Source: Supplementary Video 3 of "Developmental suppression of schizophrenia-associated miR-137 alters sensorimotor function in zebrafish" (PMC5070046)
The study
The authors raise or lower miR-137, a small regulatory RNA linked to schizophrenia risk, in developing zebrafish and examine anatomy and behaviour. One way of lowering it is to inject one- to four-cell embryos with a morpholino, MO137-02, designed to block miR-137 maturation.

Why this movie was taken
It is an example of the flash-of-light assay, one of the behavioural tests used alongside touch tests. Two circular fields are shown side by side, one animal in each, stated to be 3 days post fertilization. Left: injected with 8 ng of control morpholino. Right: injected with 8 ng of MO137-02. The view is plain greyscale transmitted light with no fluorescent marker. The assay is described as a 30 s recording with two flashes (about 60 000 lumens) at 10 s and 20 s; it is not stated whether this file covers the whole recording at real speed. No clock or scale bar is visible in the frames supplied. The strain is probably Casper, as for the related figure.

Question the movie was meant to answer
How does each larva behave before and after the flashes, and do the two animals differ?

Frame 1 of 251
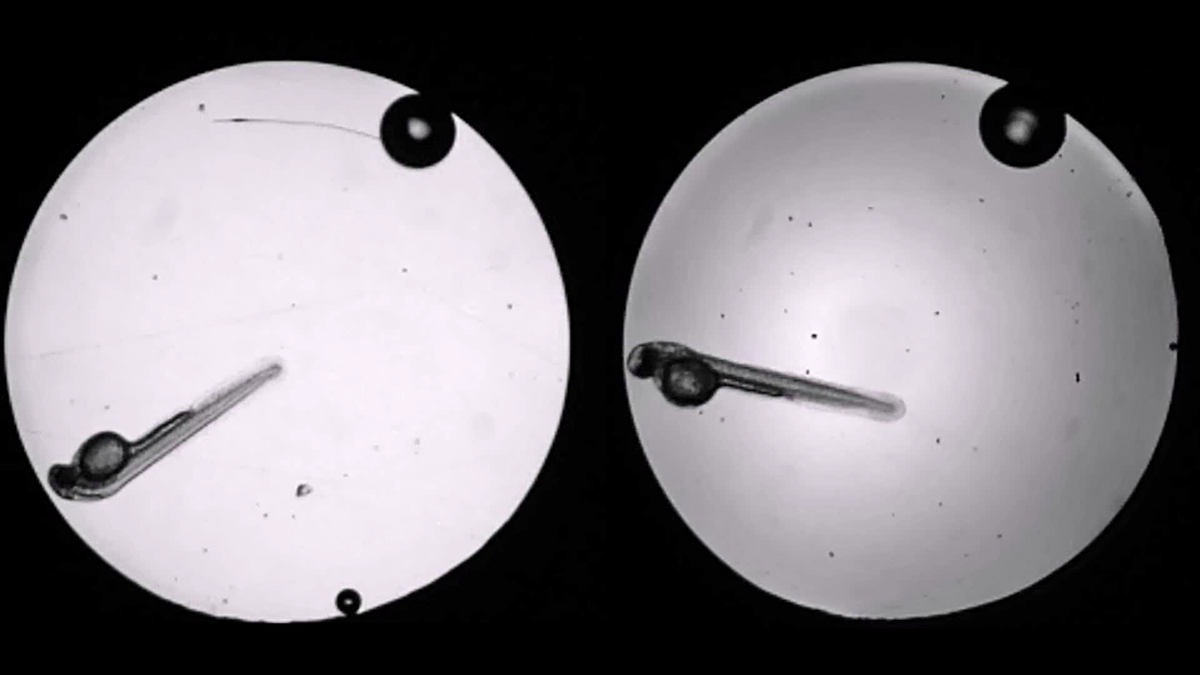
Each dish holds one zebrafish whose nervous system must turn light into movement. Photoreceptors, in the eye or deep in the brain, excite brainstem neurons that project to the spinal cord. Spinal circuits then drive the trunk muscle on the left and right sides in alternation, bending the tail to swim. In other work, brain opsins outside the eye drive light-evoked movement in embryos around 30 to 40 h old, and visual startle appears around 3 days, so either route could matter here. miR-137 normally represses many target mRNAs, including neuronal ones; MO137-02 should block its maturation, and the flashes test whether this sensorimotor chain still works normally.

Both animals now lie on their sides with straight tails, showing no bend in this instant, though one frame cannot establish rest. Each still carries a large round yolk with its narrow extension along the trunk, so it is living on maternal reserves, and no inflated swim bladder is evident. The control's head is strongly flexed over the yolk, an early-looking shape for the stated 3 days, perhaps from slow development. The morphant has the same basic body plan, with no gross trunk curvature. The fields are unevenly lit, so tissue darkness cannot be compared between the animals.

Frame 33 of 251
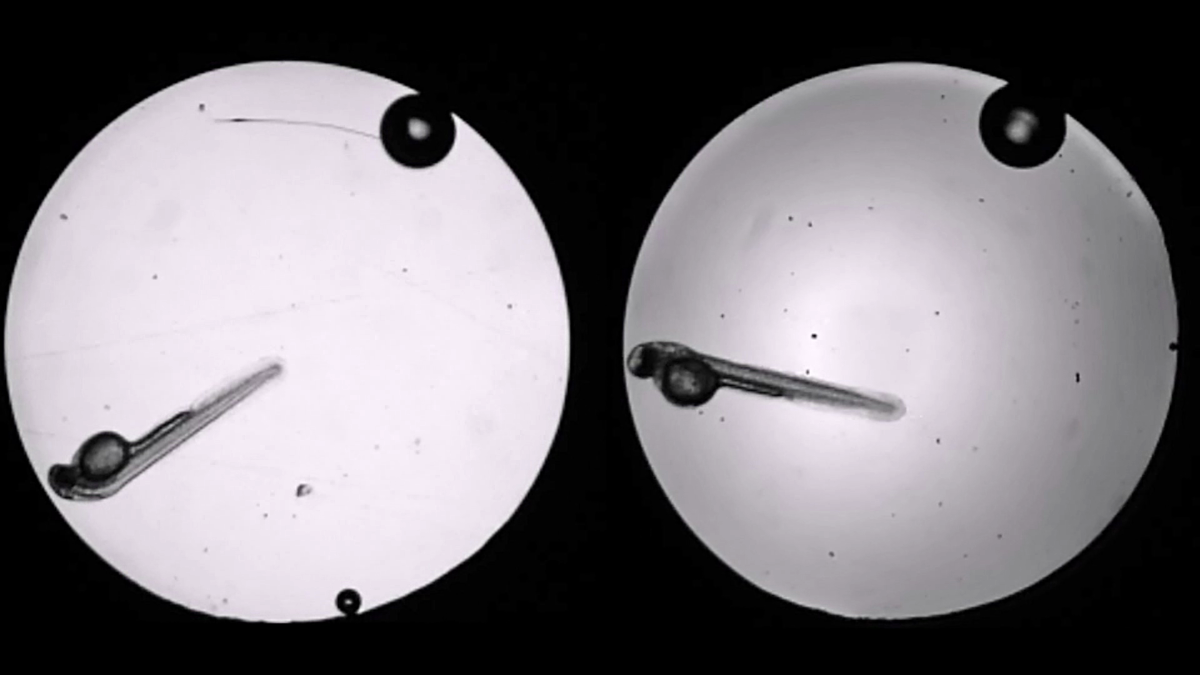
Both animals are quiescent: neither trunk bends and neither body changes place or angle through frame 33, which strengthens the earlier tentative reading of rest. Their spinal swimming circuits are probably receiving too little excitation from the brainstem to recruit motor neurons, so the trunk muscle stays relaxed. The steady viewing light evidently does not drive swimming by itself. In other work, fish of about one day coil spontaneously through electrically coupled spinal neurons, and this activity fades as stimulus-driven behaviour takes over; neither animal shows such coiling here.

The clear movement is the heartbeat: a spot between head and yolk pulses in each fish, about once every ten frames in both, so both are alive with similar cardiac rhythm. No flash is evident yet, so this stretch serves as baseline. The morphant shows no spontaneous activity that would separate it from the control. Stillness cannot reveal whether either animal's light sensing, descending pathways or muscle is impaired, because a healthy fish at this stage also spends long periods motionless.

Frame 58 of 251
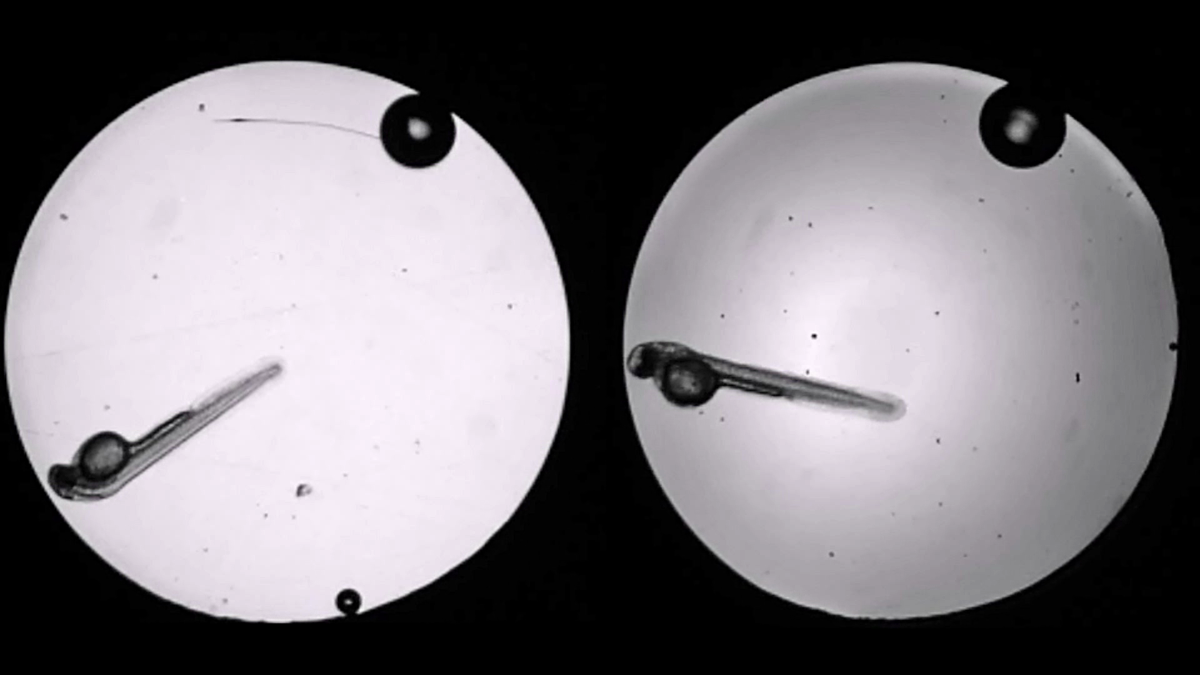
Both animals stay at rest through frame 58: neither trunk bends, neither body turns or drifts, and the morphant's tail tip keeps the same position beside its surroundings. The absence of bending suggests that the swimming circuits in both spinal cords remain below the threshold for recruiting motor neurons, although muscle activity was not measured. Both hearts keep beating about once every ten frames.

The longer quiet stretch makes frequent spontaneous movement unlikely in either fish over this period, so a clear bend soon after a flash would be easier to attribute to the light. It also gives no sign that MO137-02 has made this animal restless. The heartbeat gives a rough clock: other zebrafish average 137 beats per minute at 48 h and 171 at 72 h (PMC13262856), so each frame probably lasts 36 to 45 ms and the file only about 9 to 11 s. It is then an excerpt of the 30 s assay. No flash is evident yet, so whether the morphant can sense and respond to light remains untested.

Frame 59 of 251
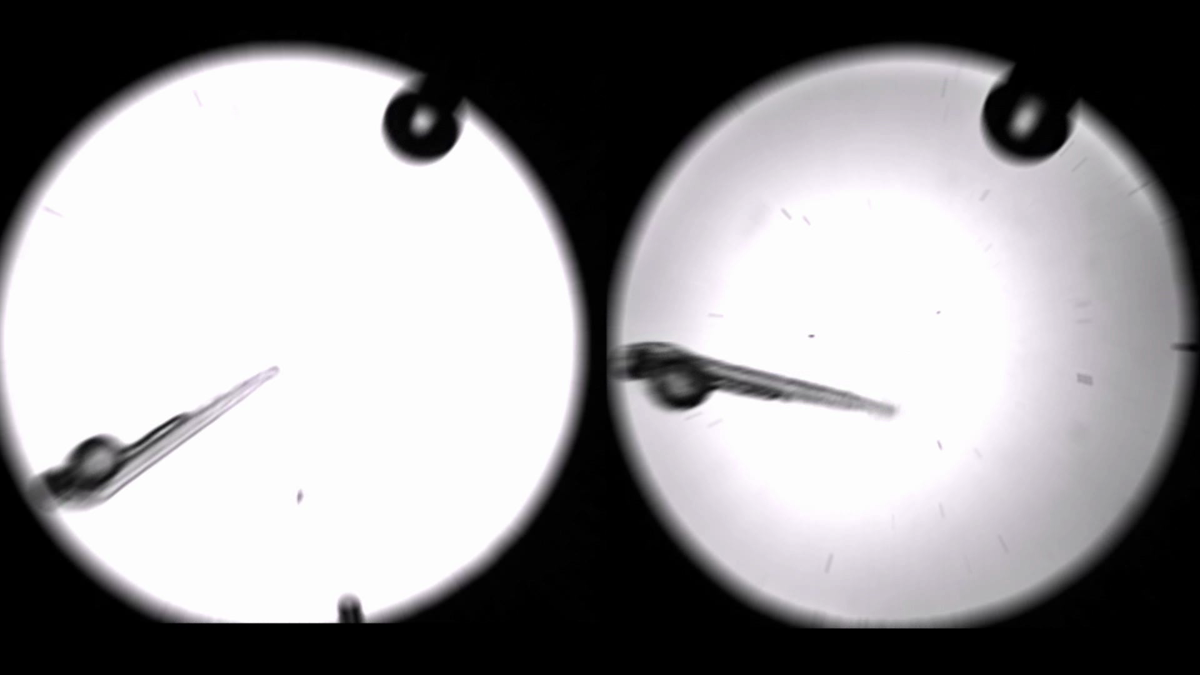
Both animals are probably receiving the first flash: the two fields brighten abruptly together, and neither body has yet answered with a bend. In each fish, photopigment in the eye or deep brain should now be absorbing far more light, but the signal must still pass through brainstem neurons to the spinal cord before trunk muscle contracts. In other work, light-evoked movement driven by brain opsins follows the stimulus by about a second or more, and visual startle by tenths of a second. By the heartbeat clock one frame is only about 0.04 s, so straight trunks do not show that either animal is blind or unresponsive, including the morphant.

The smeared heads and yolks are not twitches: each dish is magnified and streaked outward from its own centre together with its bubbles and debris. Real light does not enlarge a fish, so the brightening looks like an effect added in editing to mark the flash. It probably shows when the light came, but not its strength.

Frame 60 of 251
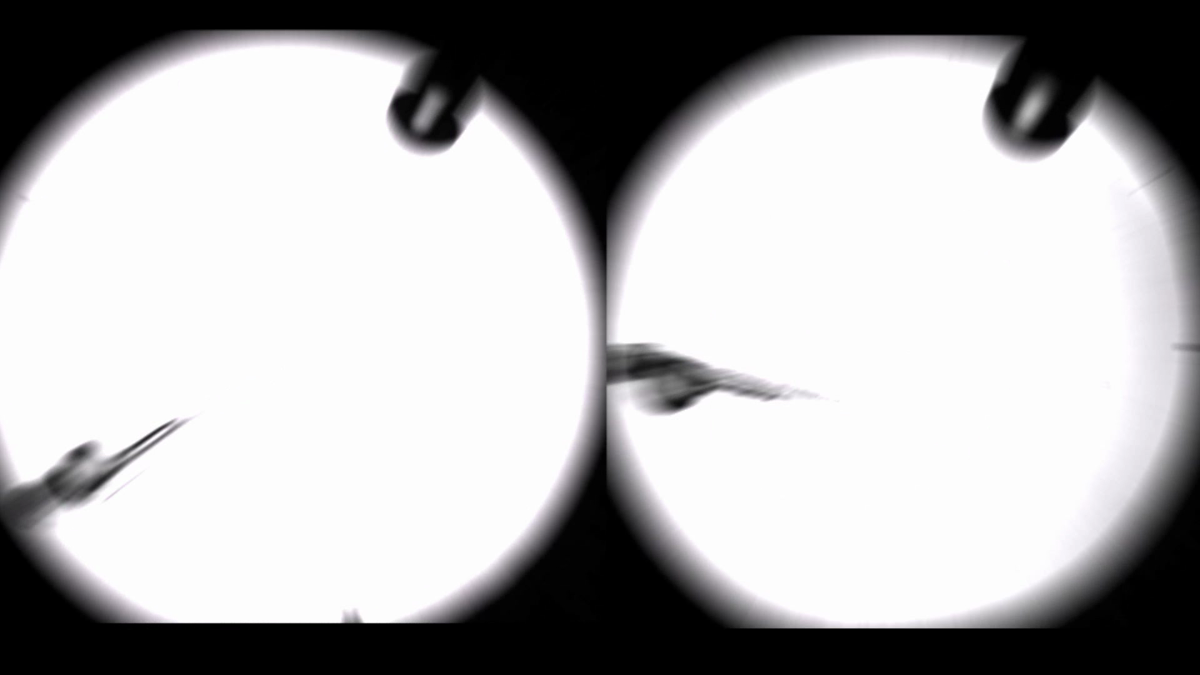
Both nervous systems are probably now under much stronger light, but neither animal shows a definite motor response. Overexposure hides nearly all of both fields, and the trunk segments that can still be followed keep their earlier line, with no clear bend in the control or the morphant. If photopigments have been strongly activated, the signal is still being processed upstream of the spinal motor neurons; about 0.04 s after onset is too early to expect a slow light-evoked response.

Neither tail has shortened or curled: the thin, nearly transparent caudal muscle and fin are lost in the overexposure, while the denser head and yolk remain visible. The outward shift and smearing of both bodies is shared by the fixed objects and by the dish edges, which swell about their own centres, so it is an effect on the image and not swimming. It also limits what the frame can say: a small twitch in either animal cannot be excluded, and the morphant cannot yet be separated from the control.

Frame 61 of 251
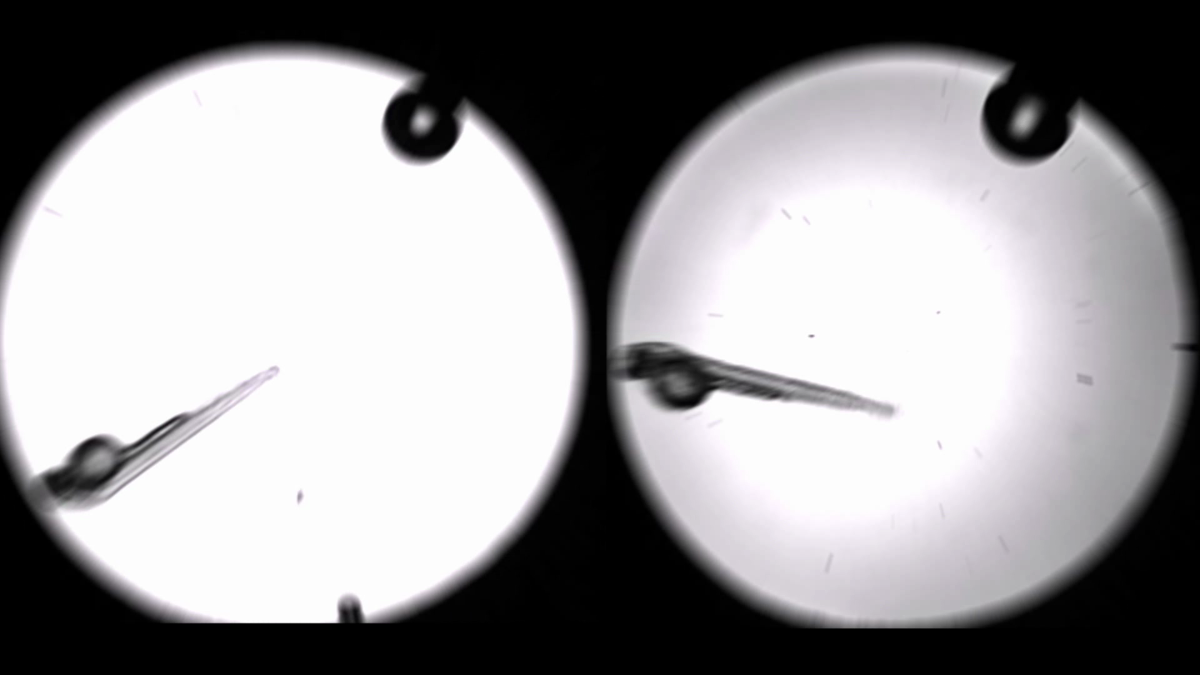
Neither animal has made a visible motor response by the time its tail can be seen again: both trunks run straight to the tip, supporting the earlier view that overexposure, not curling, had hidden them. Any light signal has therefore not yet recruited spinal motor neurons strongly enough to hold a bend on one side, although a twitch that ended within the glare could have been missed.

The outward smear of the yolks is receding along with that of the fixed objects, so neither fish has swum. In both dishes this frame repeats frame 59 almost exactly: brightness and magnification rise and fall in mirror image, as an editing effect would. The morphant's field looks dimmer only because it was dimmer before the flash, so both responses can be timed from the same mark.

The effect cannot tell how long the real light lasted. Photopigment already activated can keep driving downstream neurons after the light falls. Silence this early does not separate the morphant from the control.

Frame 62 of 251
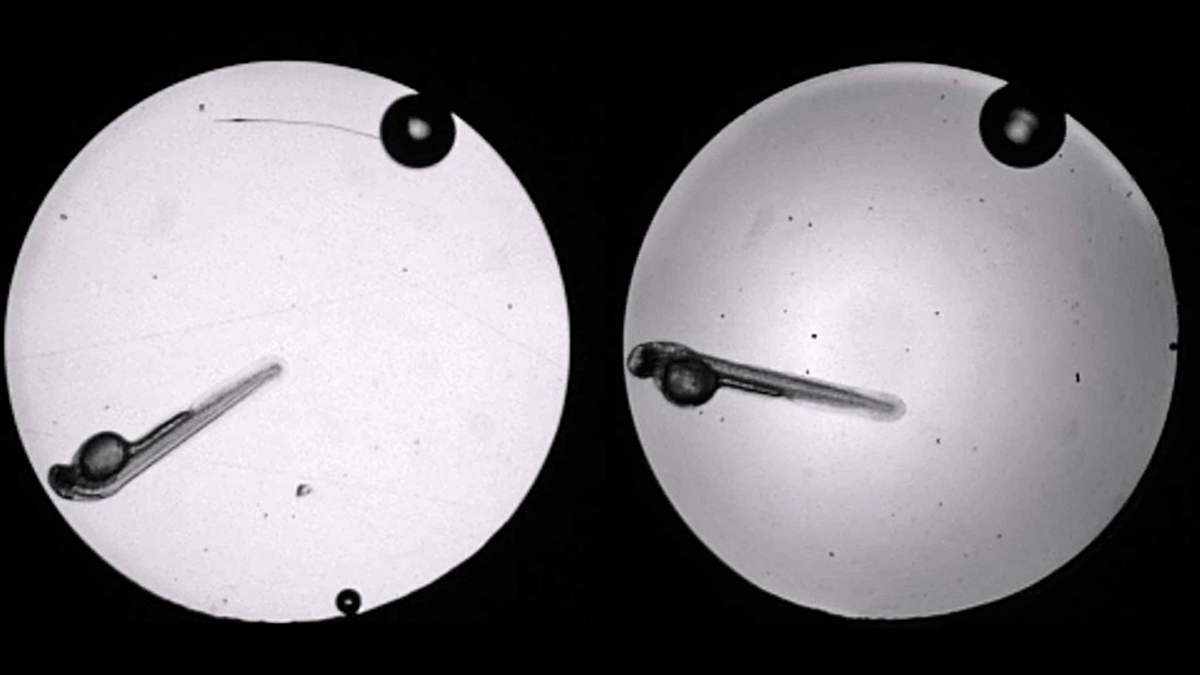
Neither nervous system has turned the first flash into a visible movement by the time the glare clears. Both animals, now sharp from head to tail, still lie on their sides with straight trunks, in exactly the place they held before the brightening. The muscle on the two sides is therefore not holding a bend, and neither fish has swum away under cover of the overexposure. Only a twitch that returned fully to rest could have been missed.

The bright mark lasted three frames, roughly 0.1 s by the heartbeat clock, but the neural effect of the light need not be over. In other work, responses driven by deep-brain opsins begin a second or more after a brief light pulse, so signals may still be building in the hindbrain. A visual startle, with a delay of tenths of a second, is not yet excluded either. Light-evoked movement is first detected at about 68 h and vision matures from 3 to 5 days (PMC3530609), so the visual route may be immature. The following frames, rather than this shared stillness, must test whether the morphant differs from the control.

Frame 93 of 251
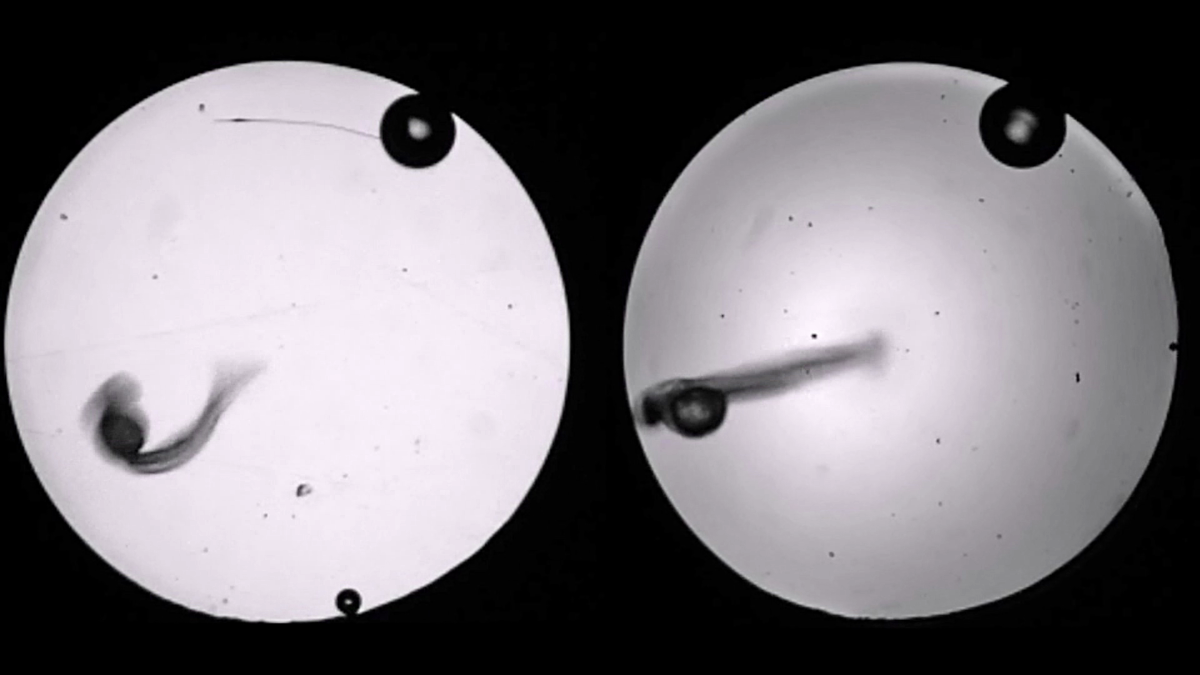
Both spinal cords have now begun driving swimming muscle, the morphant's first. The morphant stays still through frame 73, stirs at frame 74 and leaves the wall bending by frame 77. Its muscle folds it into a C at frame 81, it sweeps straight again in frame 82, and by frame 84 its head is back at the wall in a new orientation. Smaller tail strokes follow; the apparent lull at frame 88 is a repeated image. The control stays motionless through frame 91, starts in frame 92 and is now thrown into a strong bend, its head and tail swinging toward the same side.

The onsets come about 15 and 33 frames after the flash, probably 0.5 to 0.7 s and 1.2 to 1.5 s by the heartbeat clock. The control's delay is typical of a slow photomotor response involving brain opsins; the morphant's lies between that and a visual startle, so the sensory route is open and spontaneous movement remains possible for either fish. The morphant's spinal circuits and muscle clearly can generate movement, so MO137-02 has not paralysed it. Its earlier start might mean greater excitability, but one animal per condition cannot establish a morpholino effect.

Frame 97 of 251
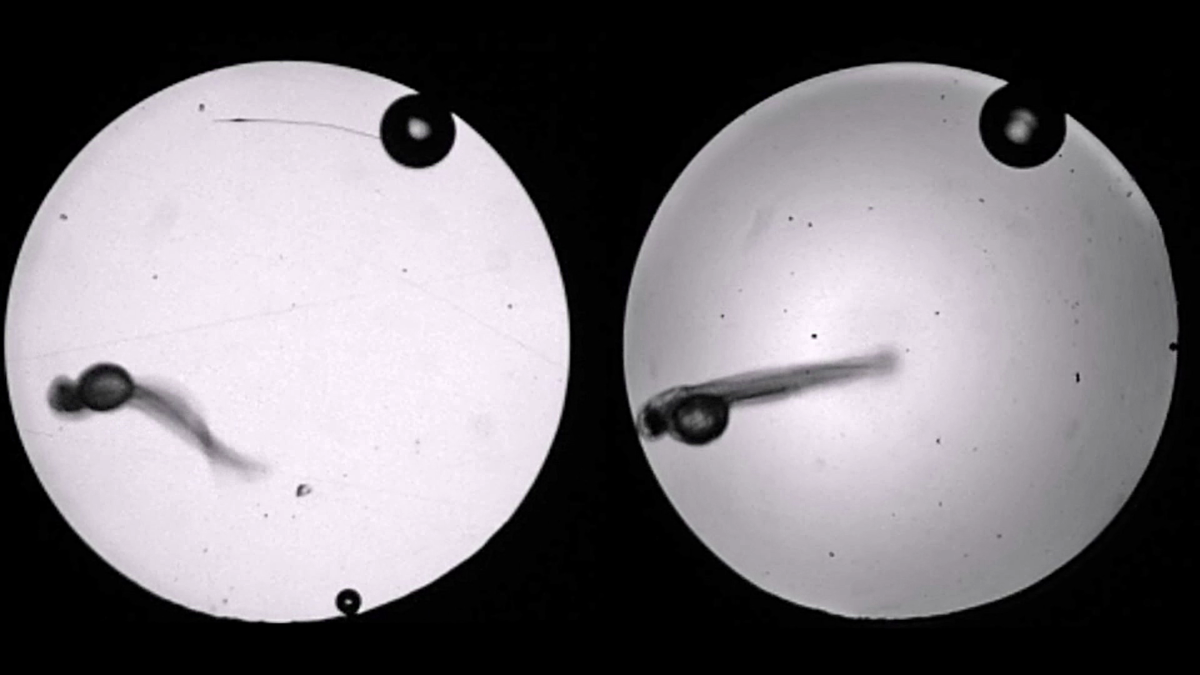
The control's spinal cord has moved from one strong bend into swimming-like activity that uses both sides. Its muscle deepens the bend into a C by frame 94 and keeps much of it through frame 95. The front of the trunk then unbends while the tail is still curved, and by frame 97 the trunk arches the opposite way. This order suggests that motor neurons fire from head to tail, with inhibitory interneurons crossing the cord to help alternate the sides. The overlapping tail outlines, however, mean the fish can beat faster than the frames resolve, so some beats are probably missed. The strokes do reorient the control, swinging its head toward the wall and shifting its yolk.

The morphant is still active, but its tail sweeps only through small angles while its head stays at the wall. Its circuits may be driving weaker beats late in a longer bout, or wall contact may be blocking progress and prolonging the effort. The control's vigour at this moment therefore does not establish a motor deficit in the morphant, because their bouts began at different times.

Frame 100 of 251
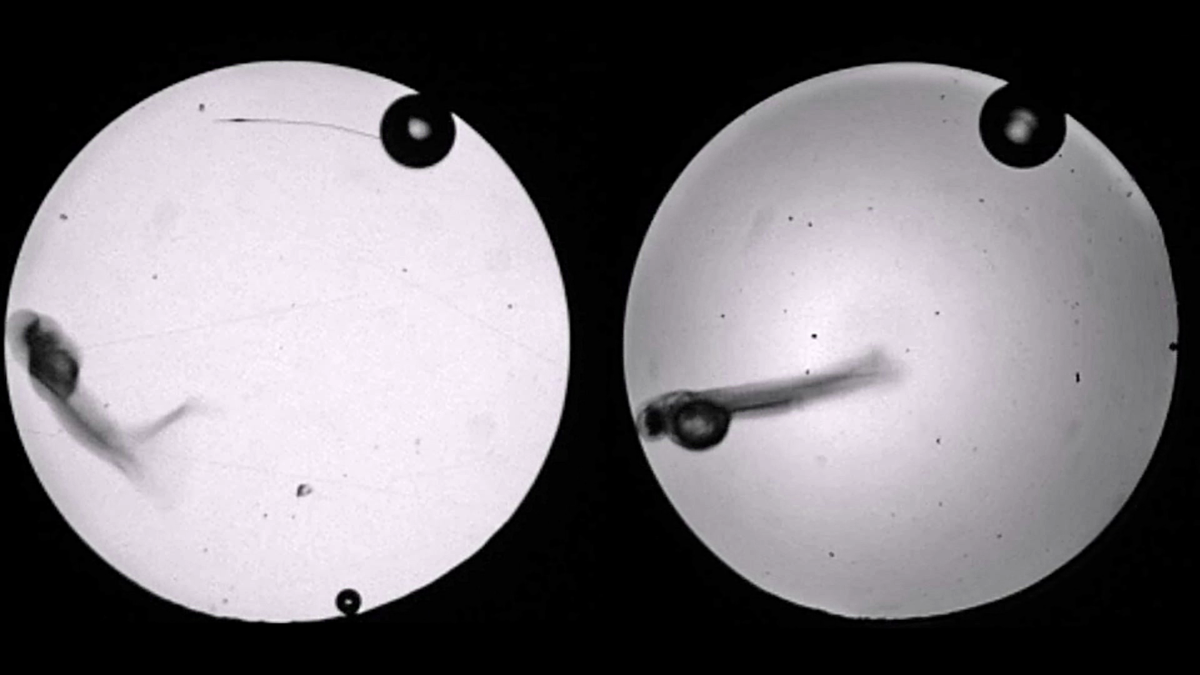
The control's spinal cord is now producing propulsive swimming, not just turning. Its trunk is caught in two opposite arcs within frame 98, so muscle on both sides contracts in quick succession, faster than the frames resolve. The tail then curls one way in frame 99 and the other way by frame 100. These strokes carry the fish forward by about one yolk diameter until its head meets the wall, where it pivots along the edge. Touch receptors in the head skin may now add excitation, so later activity cannot be credited to light alone.

The morphant's tail still sweeps slightly while its head stays at the wall, so its bout persists without progress. One caution applies to my earlier suggestion of weaker beats: its yolk lies beside the trunk in side view, so left-right bends would point largely toward or away from the camera and look small. The control has probably rolled, bringing its bends into view. Tail amplitude therefore cannot be compared directly between them.

